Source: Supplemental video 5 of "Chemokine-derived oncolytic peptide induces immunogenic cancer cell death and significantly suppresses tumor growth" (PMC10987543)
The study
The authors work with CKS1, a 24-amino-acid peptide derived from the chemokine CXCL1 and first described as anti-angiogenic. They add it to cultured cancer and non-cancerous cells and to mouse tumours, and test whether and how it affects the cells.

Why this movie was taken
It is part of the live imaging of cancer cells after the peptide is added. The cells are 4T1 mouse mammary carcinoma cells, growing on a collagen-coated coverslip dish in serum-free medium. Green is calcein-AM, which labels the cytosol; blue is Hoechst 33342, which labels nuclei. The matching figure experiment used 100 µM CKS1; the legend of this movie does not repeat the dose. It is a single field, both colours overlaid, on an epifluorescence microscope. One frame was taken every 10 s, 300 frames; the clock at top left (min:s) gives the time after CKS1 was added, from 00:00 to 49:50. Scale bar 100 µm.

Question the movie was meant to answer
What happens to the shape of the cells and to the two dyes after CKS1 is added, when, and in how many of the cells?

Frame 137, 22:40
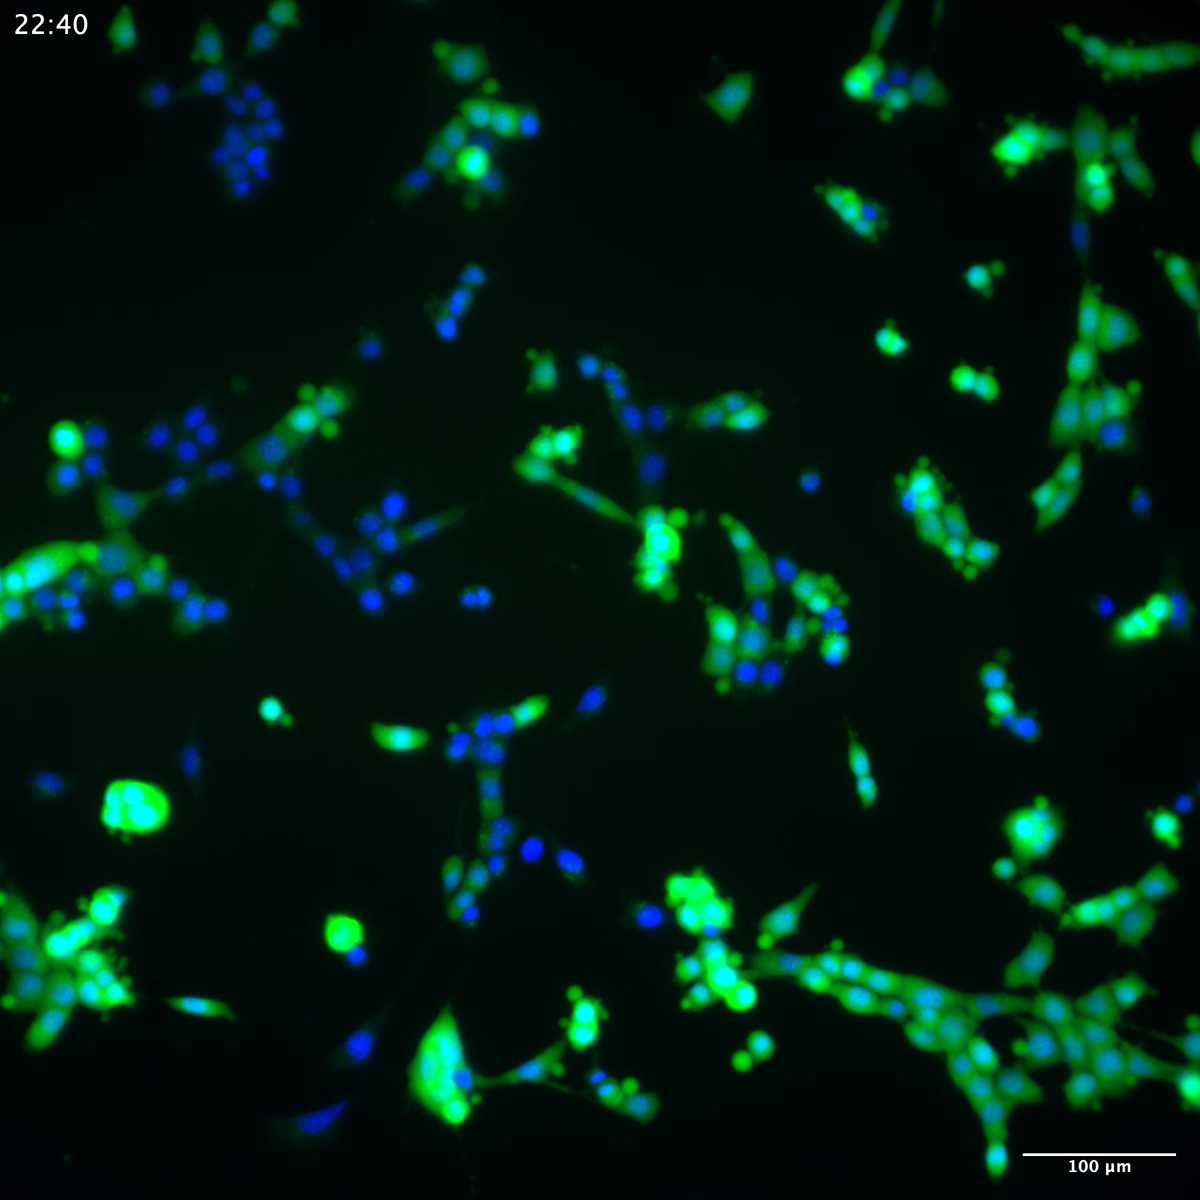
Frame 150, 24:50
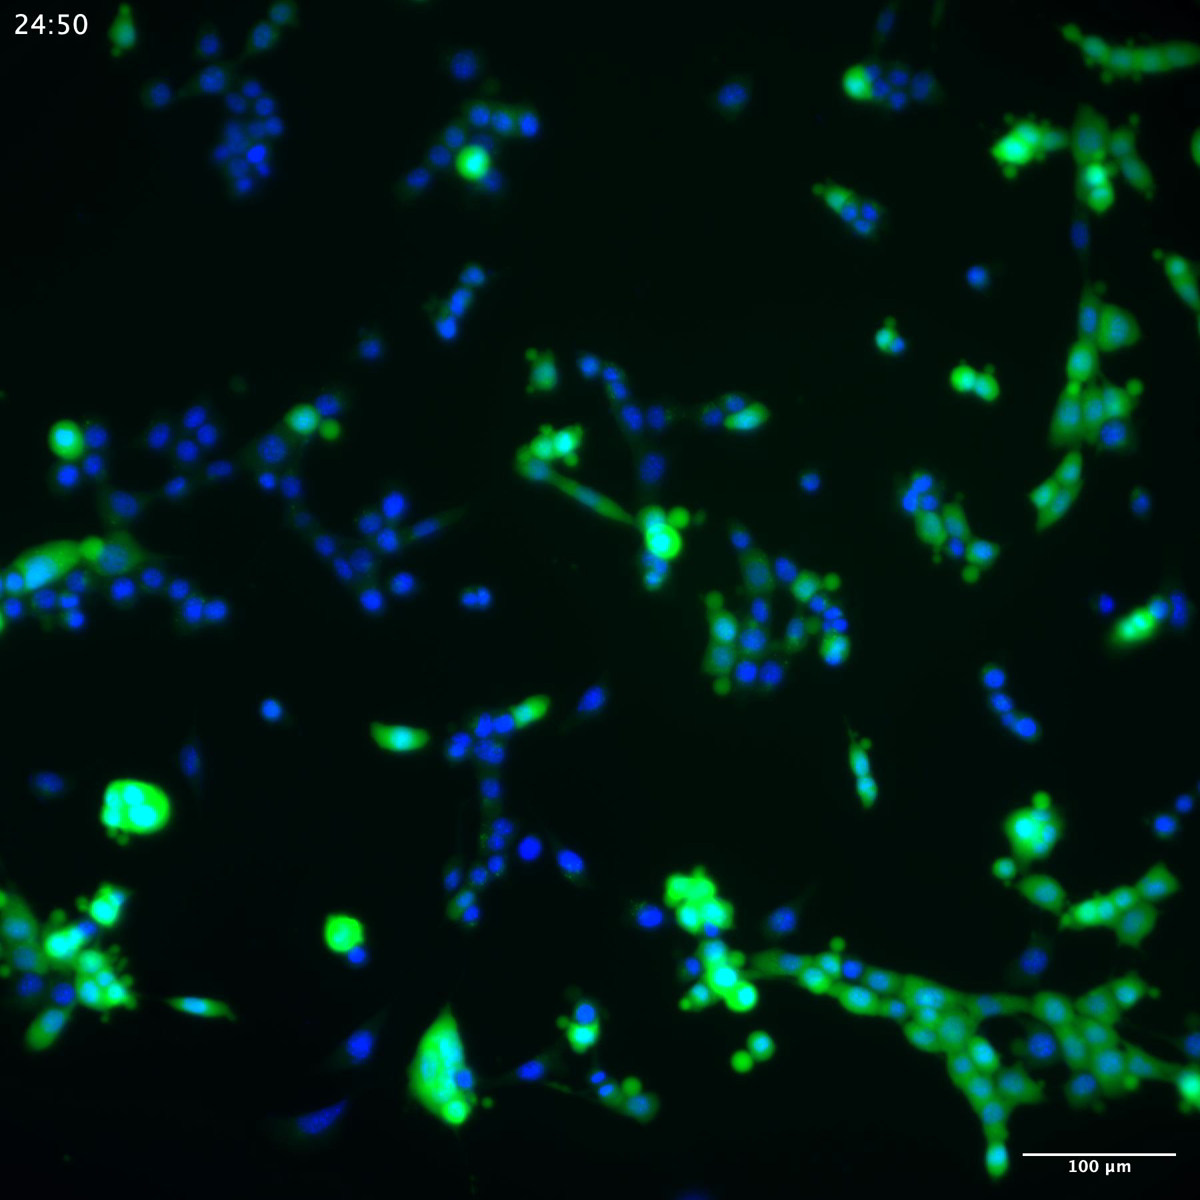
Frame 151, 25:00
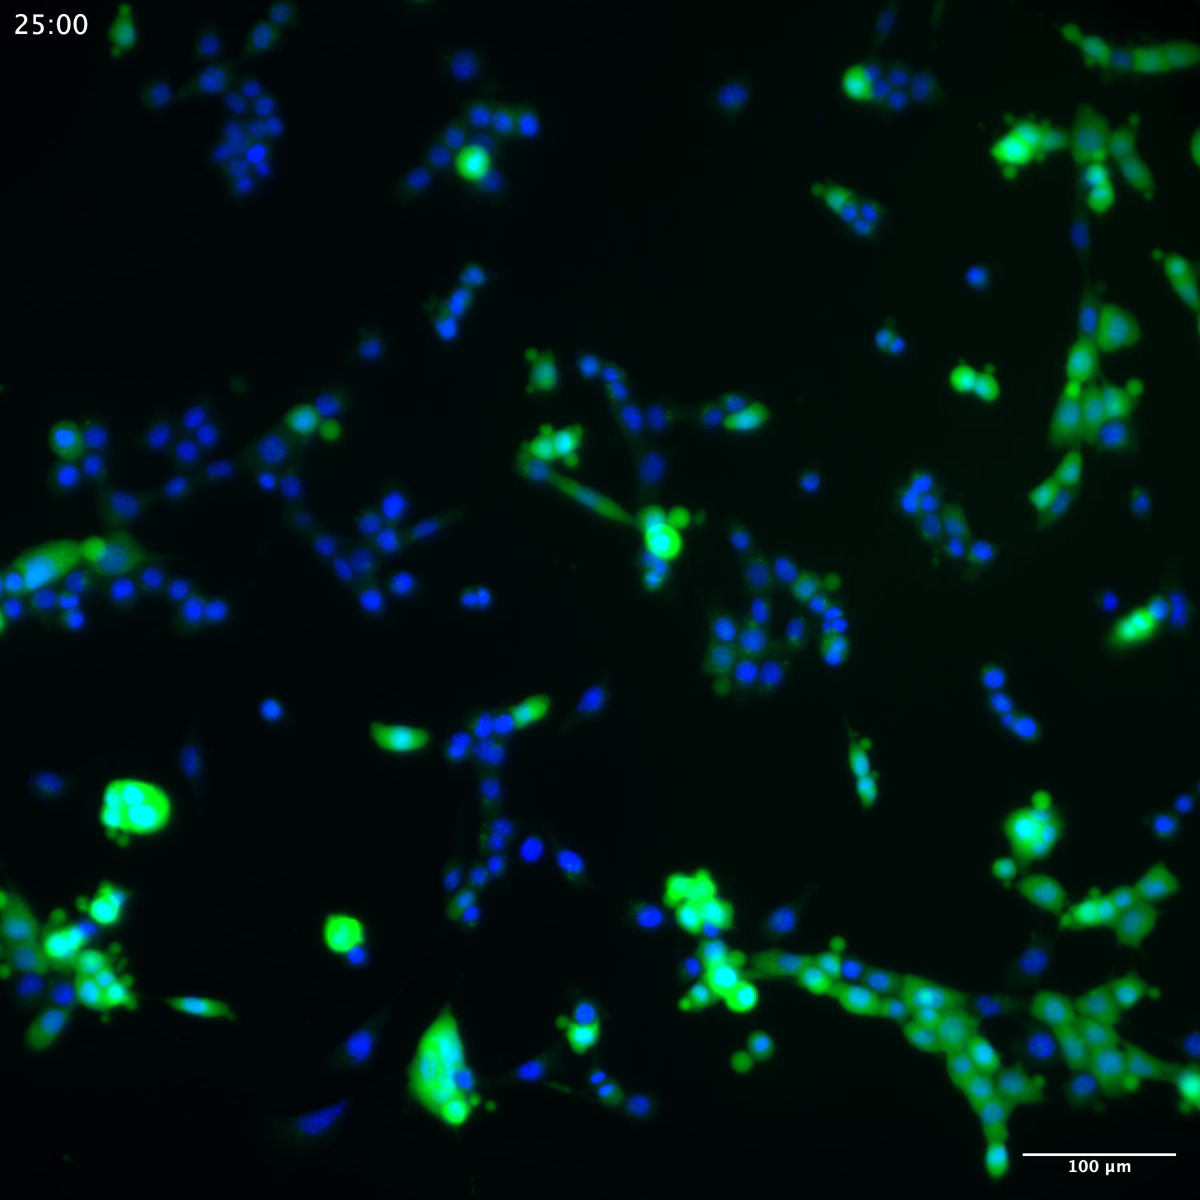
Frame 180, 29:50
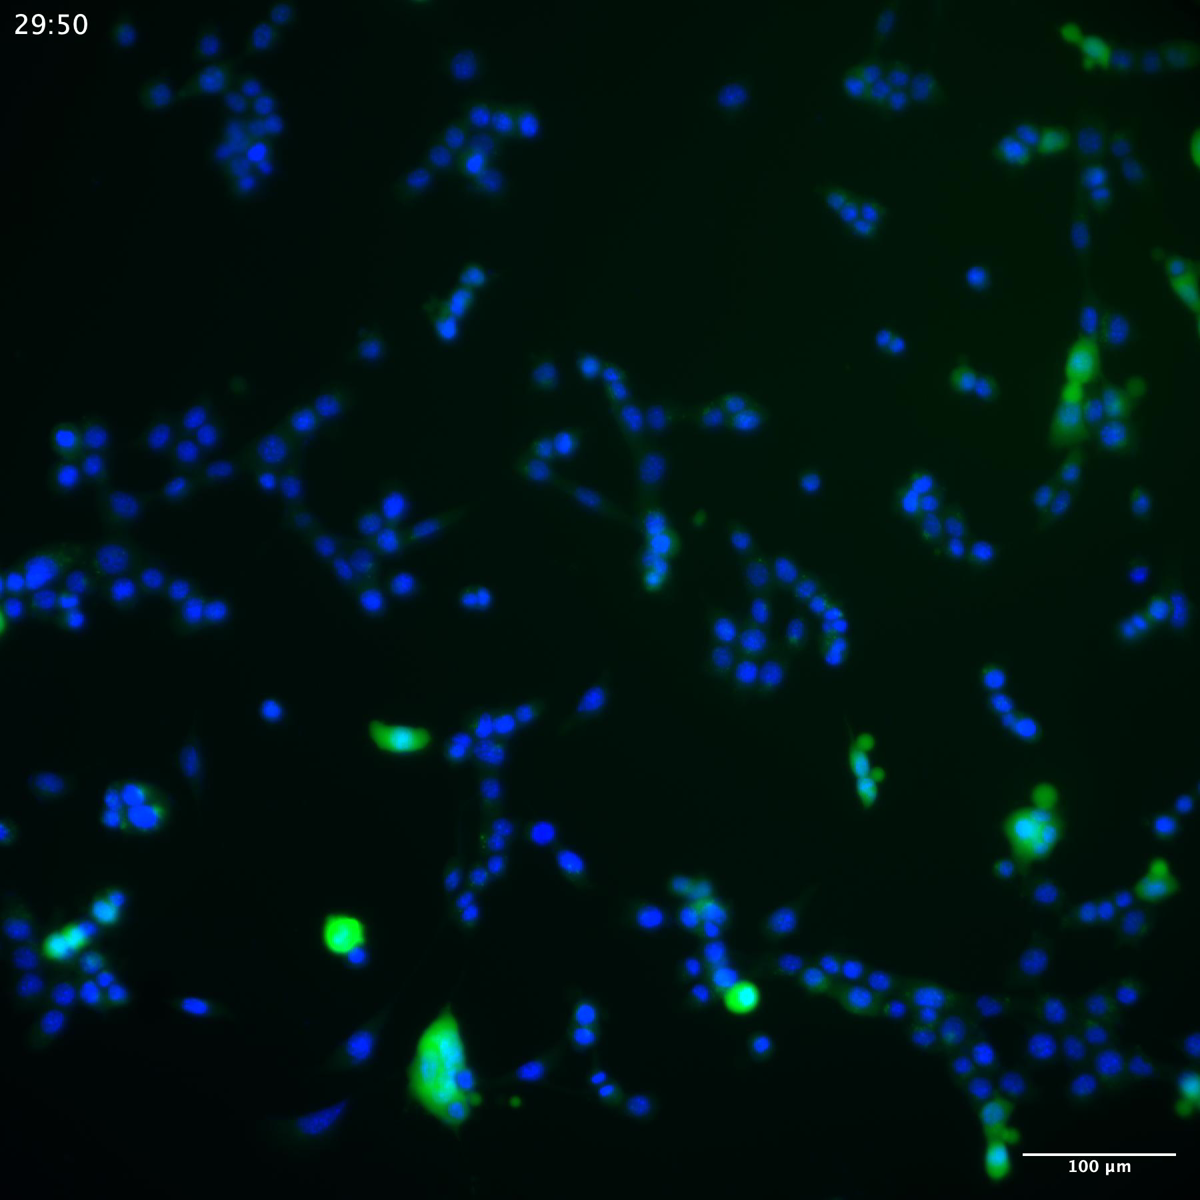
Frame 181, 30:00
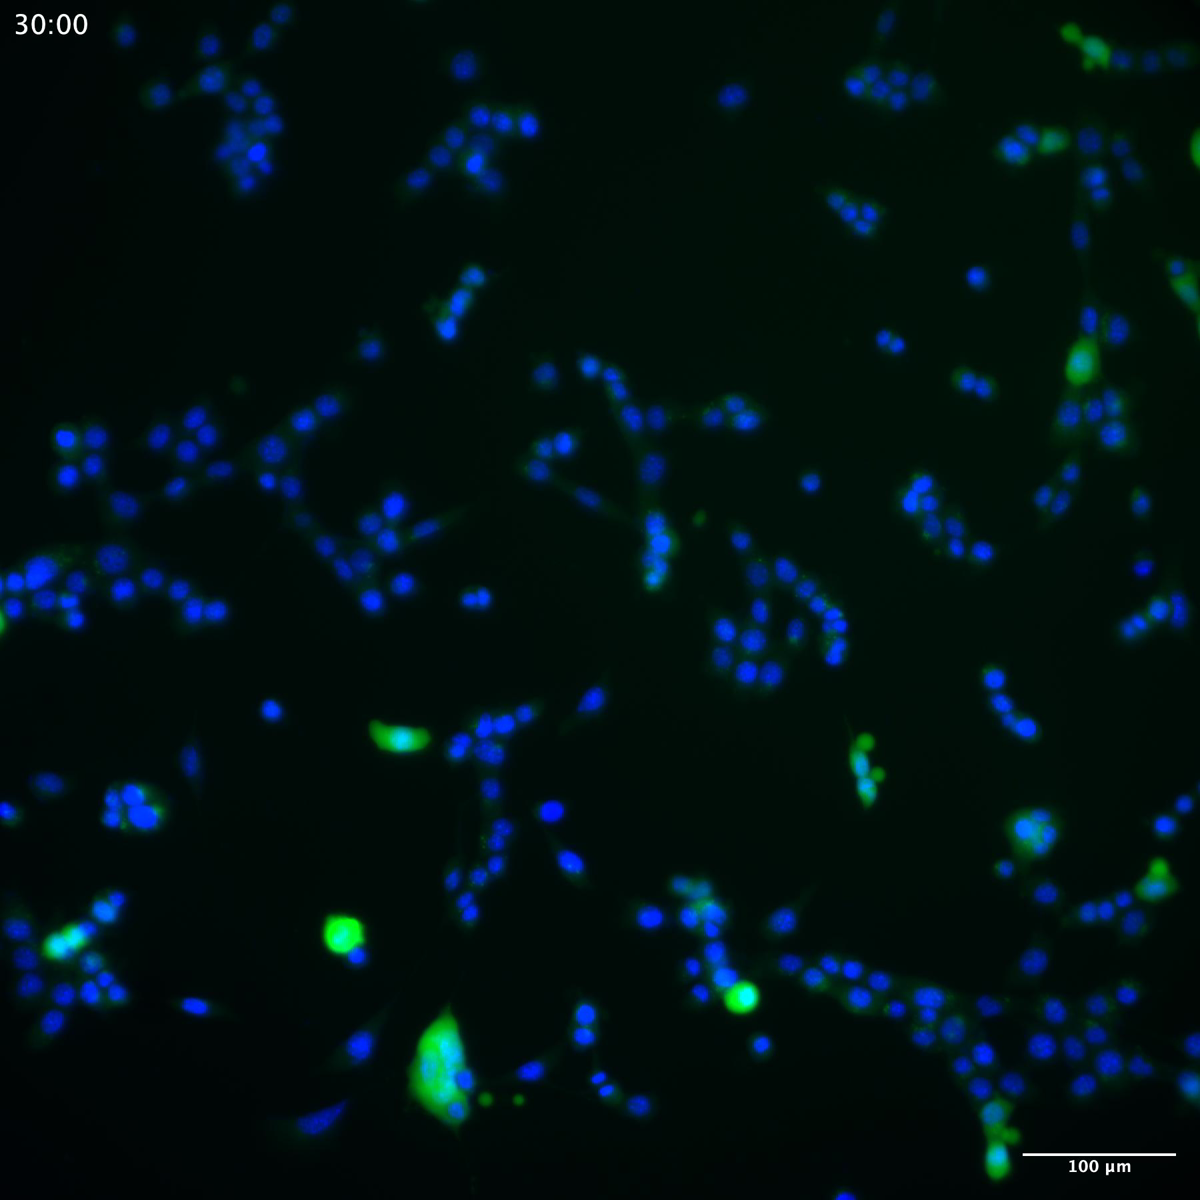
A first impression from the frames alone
Touching cells rupture many minutes apart, each in a switch-like way. Seen: the small cell of the lower-left pair is bare by about 19:50, yet the large cell touching it stays bright until about 35:40, some 16 minutes later. Each then empties over a minute or two, a time much shorter than the delay between them. Inference: two cells in nearly the same medium differ this much, so the threshold is probably a property of the cell (peptide uptake, membrane charge, repair capacity, cycle stage) rather than local dose alone. It also argues against free dye exchange between the two.

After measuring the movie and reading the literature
Touching cancer cells sometimes burst many minutes apart
After a membrane-damaging peptide is added, one small cancer cell empties about 17 minutes before the large cell touching it, but this is the extreme of 116 touching pairs measured: two thirds of them empty less than two minutes apart.

What could not be tested comes first. No movie measures bound peptide, repair, membrane charge or cell cycle in the cells that rupture late, and the dish was not mixed. The cause of the delay is therefore open.

What is seen: CKS1 makes 4T1 cells bleb and lose their cytosolic dye. In the named pair the small cell empties at 19:30 and the large one at 36:10, each in under a minute. The large cell's centre is clipped, but its unclipped rim does not step down at 19:30 and falls only with the late event. Drift and repeated frames do not explain it.

The pair is not typical. Of 116 touching pairs, 66% differ by less than 2 min, 8 reach 5 min and 3 reach 10 min; this is the largest. Only two pairs pass 10 min by both timing methods. The reader's other examples are weak: about 2 min in the rounded clump and 0.3 min in the spindle cells, as I identified them. Emptying is slower in many cells, with a median of 2.7 min.

Near cells tend to be similar in timing. After removing a field trend that holds 39% of the variance, correlation is 0.59-0.66 in touching pairs and 0.28-0.42 at 18-30 um. Several nuclei in one cell inflate the closest range.

Does this show a threshold that belongs to the cell? Only in part. In movie 2, fluorescent peptide is near-uniform around three touching pairs, and in two of them one cell stays dark at least 6 min after its partner fills. So lack of peptide in the nearby medium fails for those two pairs. Against a fixed cell property, nuclear size, Hoechst and calcein do not predict timing, isolated cells have a tight middle half, and the flat late hazard allows a random last step. The large cell's two-lobed nucleus is one case.

Free dye exchange is not supported: 26 unclipped receiver traces show no extra fall at the neighbour's rupture.

The paper plots the population spread (Fig. 3D; S2C) and states 15-30 min; in the passages read there is no comparison of neighbours. PMC5682879, opened, times single-cell lysis in another system. What remains new is the distance-dependent comparison, from one field with no untreated control: most touching cells rupture together and few do not.

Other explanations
1. Local dose, access or height. For: the field trend and local synchrony; the large cell is rounded, with a dim, blurred nucleus. Against: a 16.7 min gap across about 15 um, where small molecules diffuse in seconds (established knowledge); near-uniform medium in movie 2, though that is another dish and the rings may include neighbour pixels. As sole cause of the pair gap about 15%; a likely part of the field trend.
2. Chance: similar cells with a random last step. For: late hazard is flat near 0.2 per min; no cell feature predicts timing; the pair was picked as the extreme of 116; 18% of pairs 250-900 um apart differ by more than 10 min. Against: the gap is about 8 times the robust pair SD, or about 5 times the ordinary one. About 30%, not excluded.
3. Clipping or neighbour glow. Against: the unclipped rim. Under 3%.
4. Local synchrony as a measurement effect: several nuclei in one cell counted as pairs, and neighbour glow. Seen in places; against as the whole cause: it persists at 18-30 um and with steepest-fall timing, though weaker (0.28 against 0.42). About 25% as main cause of the synchrony.
5. The late large cell is abnormal or dividing. Its nucleus is two-lobed and dim; n=1, untested; a version of the best reading.

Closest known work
Nearest opened: PMC10987543 (source, passages): same cells, peptide and dye loss, with the population spread. PMC5682879 (opened, passages): single-cell time-lapse of permeability and lysis in pyroptotic macrophages; different trigger, no touching-pair comparison in what I read. What is left as new after these: the pairwise and distance-dependent comparison of rupture times in one field.
Abstract only, so leads: PMC6298785 (LL37 in E. coli, heterogeneous peptide absorption, more likely late in the division cycle); PMC12226021 (efflux and tachyplesin survival in bacteria); PMC4741498 (LTX-315 disrupts melanoma cell membranes). The search covered titles and abstracts only, so absence is weak evidence.

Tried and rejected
Clipping as cause of the late fall (unclipped rim). Repeated frames and drift. A crop that missed the pair was redone (then 5). Nuclear area, eccentricity, Hoechst, calcein and saturation as predictors: no useful link. Dye transfer to neighbours: no extra fall. A false nucleus at x194,y1096 and small fragments were removed before the pair statistics. Movie 7 is unsuitable. Not done: surface-bound peptide before rupture in movie 2, a count of pairs in movie 3, and cell-body size; no calls remain.

